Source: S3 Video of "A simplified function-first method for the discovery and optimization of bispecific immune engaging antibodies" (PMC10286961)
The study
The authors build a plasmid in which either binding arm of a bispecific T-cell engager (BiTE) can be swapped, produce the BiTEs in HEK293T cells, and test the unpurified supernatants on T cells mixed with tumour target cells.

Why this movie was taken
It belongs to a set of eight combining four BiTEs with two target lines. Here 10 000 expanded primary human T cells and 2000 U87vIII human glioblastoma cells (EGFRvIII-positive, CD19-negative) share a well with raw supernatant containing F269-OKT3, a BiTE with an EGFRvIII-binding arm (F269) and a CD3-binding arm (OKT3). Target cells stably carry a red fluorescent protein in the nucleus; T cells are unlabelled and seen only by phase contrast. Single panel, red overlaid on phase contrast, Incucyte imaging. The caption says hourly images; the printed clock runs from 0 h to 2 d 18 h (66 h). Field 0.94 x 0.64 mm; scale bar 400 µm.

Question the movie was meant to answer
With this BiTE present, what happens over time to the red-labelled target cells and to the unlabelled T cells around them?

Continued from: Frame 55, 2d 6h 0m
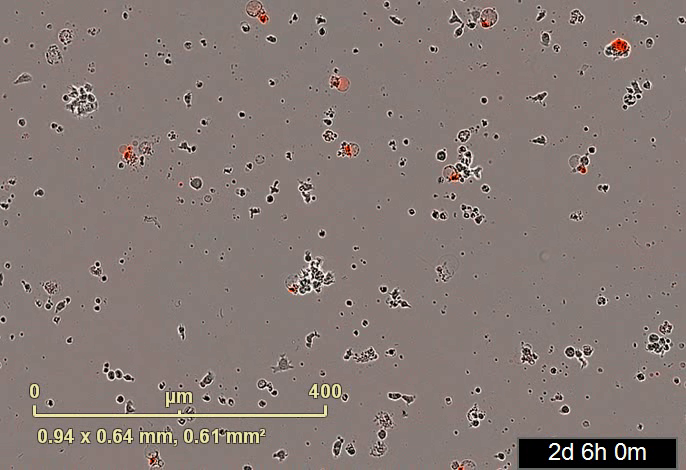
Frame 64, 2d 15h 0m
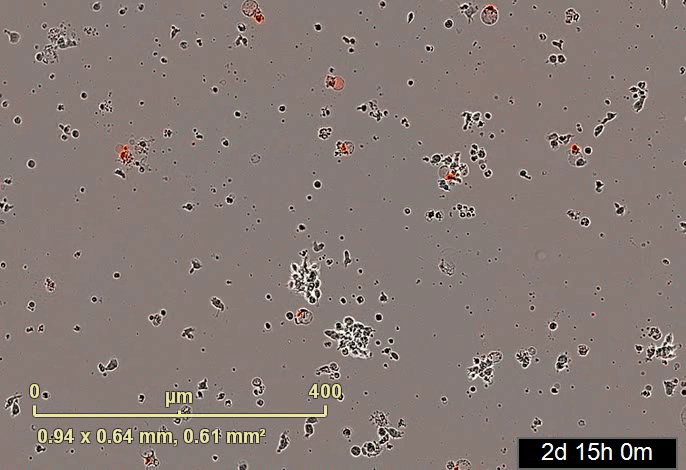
The T cells have gone from killing to moving as self-held groups that travel without any visible labelled corpse. The upper-left knot crawled about 390 µm in nine hours, roughly 160 µm of it between 57 and 58 h, then slowed beside the swollen corpse below mid-field. The mid-field knot left that corpse by 57 h and settled lower down. The two took different directions in the same hour while nearby corpses stayed put, arguing against medium flow. Adhesion between activated T cells, perhaps LFA-1–ICAM-1, probably holds them together.

T cells also still work on the dead: the small right-hand corpse turns repeatedly, its labelled fragment swinging around the balloon, probably under their pull.

The brightest upper-right corpse moved toward the field edge with T cells attached, still fully labelled at 56 h, and was gone at 57 h; they probably hauled it out of view, though sudden rupture is possible. An unlabelled body near it, covered by T cells from 54 h, swelled into a pale balloon by 57 h and had shrunk by 61 h, perhaps a dying T cell or an old faded remnant. The upper-left ghosts have crumbled into granules. No spread target has returned, and T-cell numbers still show no clear rise, although the knots make counting uncertain.

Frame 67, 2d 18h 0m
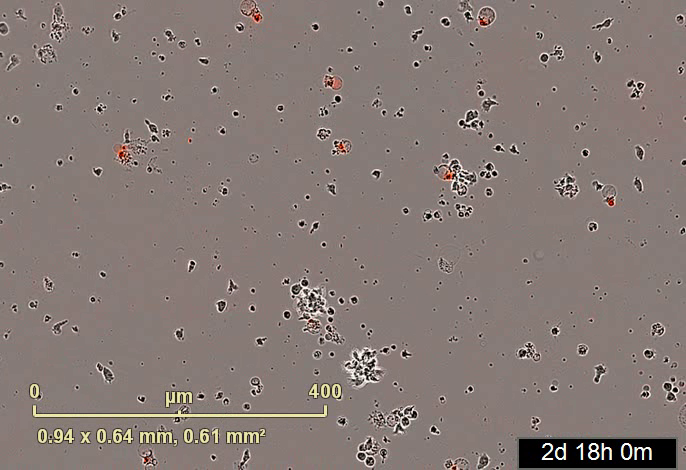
By the last hour the T cells are still active with no spread glioblastoma cell left, and their knots now go back and forth rather than travel. The upper mid-field knot reaches the swollen corpse below it by 64 h, pulls back about 50 µm by 65 h and lies against it again at 66 h. T cells at the right-of-centre corpse separate and return in the same way. So self-held groups still revisit dead targets, through residual BiTE bridges, debris or chance. That corpse below the knot wrinkles and turns granular, consistent with membrane failure. The small right-hand corpse shifts about 115 µm in one hour while most stay put, probably hauled by T cells.

Overall, contacted targets died one by one, mostly within 16 h and all by 28 h. Remaining label marks corpses. Expansion was never clear, so the initial effectors probably sufficed. BiTE and EGFRvIII dependence cannot be shown without the companion wells.

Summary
F269-OKT3 is designed to bridge EGFRvIII on glioblastoma cells to CD3 on T cells, so that T cells of any specificity can kill; the bridge itself is not visible here. At 0 h about thirty labelled targets, mostly spread, lay among scattered T cells. The first collapses came within 1 h, suggesting the expanded T cells were already armed, although plating damage may explain some. Targets then died one by one: they retracted, sometimes recovered (one even respread from a blebbed ball), then became blebbed, labelled knots within about an hour, consistent with granzyme-driven apoptosis. About a dozen remained spread at 8 h, a handful at 12 h and one at 16 h; that cell crawled onto a dead neighbour, retracted, partly recovered at 24 h and collapsed by 27 h. Corpses then swelled, leaked or ruptured over hours to days, consistent with secondary necrosis. T cells stayed motile, clustered on corpses, moved some of them, and after about 46 h formed knots that travelled without a visible labelled corpse. Clear T-cell expansion never appeared.

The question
With this BiTE present, the labelled targets were almost completely destroyed. Frames at 0, 8 and 16 h show the loss of spread cells; 31 h shows none left, and none reappears by 66 h. Label still present at 66 h marks swollen or fragmented corpses, so label alone underestimates killing. T cells stayed motile and went from scattered to partly clustered, most clearly at 66 h. Their numbers did not clearly rise: countable cell-sized bodies increased by roughly a quarter to two-fifths, which corpse fragments could supply, while knots and movement across the field edges limit counting. The movie answers what happened to the targets clearly, and the T-cell response only partly. It cannot by itself show what killing required. In the companion wells, the same targets with CD19-OKT3 or CD19-1E2, which should not bind these CD19-negative cells, stayed mostly spread and labelled bodies roughly doubled by 66 h; with F269-OKT3, Raji cells grew freely. That supports a need for the EGFRvIII-binding arm and its target, and makes plating damage a small part of the early deaths. Dependence on CD3 is not tested by these wells.

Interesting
1. Delayed, partly reversible injury. Several contacted targets retracted, respread and later collapsed abruptly; one blebbed at 4–5 h, respread by 6 h and died by 12 h. In other solid-tumour cells, killing needs several sublethal, reversible hits close together in time (PMC8410835), which would fit. The sequence is clear, the mechanism a guess. Test: calcium or membrane-damage and caspase reporters in targets, with T-cell contacts tracked at minute intervals and perforin blocked.

2. Different routes to membrane failure. One vacuolated central target, rounded by 1 h, ballooned and kept its membrane until 27 h, then became a ghost; some corpses leaked early, while others held label to 66 h. This could be variable secondary necrosis, driven by gasdermin E (PMC5216131) or independent of it (PMC12697764). The variation is clear, the pathway unknown. Test: annexin V and a membrane-impermeant dye, with caspase inhibition or GSDME knockout.

3. Cohesive T-cell knots and corpse hauling. Knots moved in different directions while nearby corpses stayed put, one about 390 µm in nine hours, arguing against flow. Similar knots appear in the other U87vIII well with killing (F269-1E2) but not in sampled frames of the CD19-BiTE wells, so they probably follow engagement. LFA-1–ICAM-1 adhesion, which aggregates activated T cells in tumours (PMC6143661), is plausible; hidden debris or residual BiTE bridges could contribute. I am fairly confident of active movement, less of the adhesion. Test: labelled T cells, LFA-1 blockade, and BiTE washout after killing.

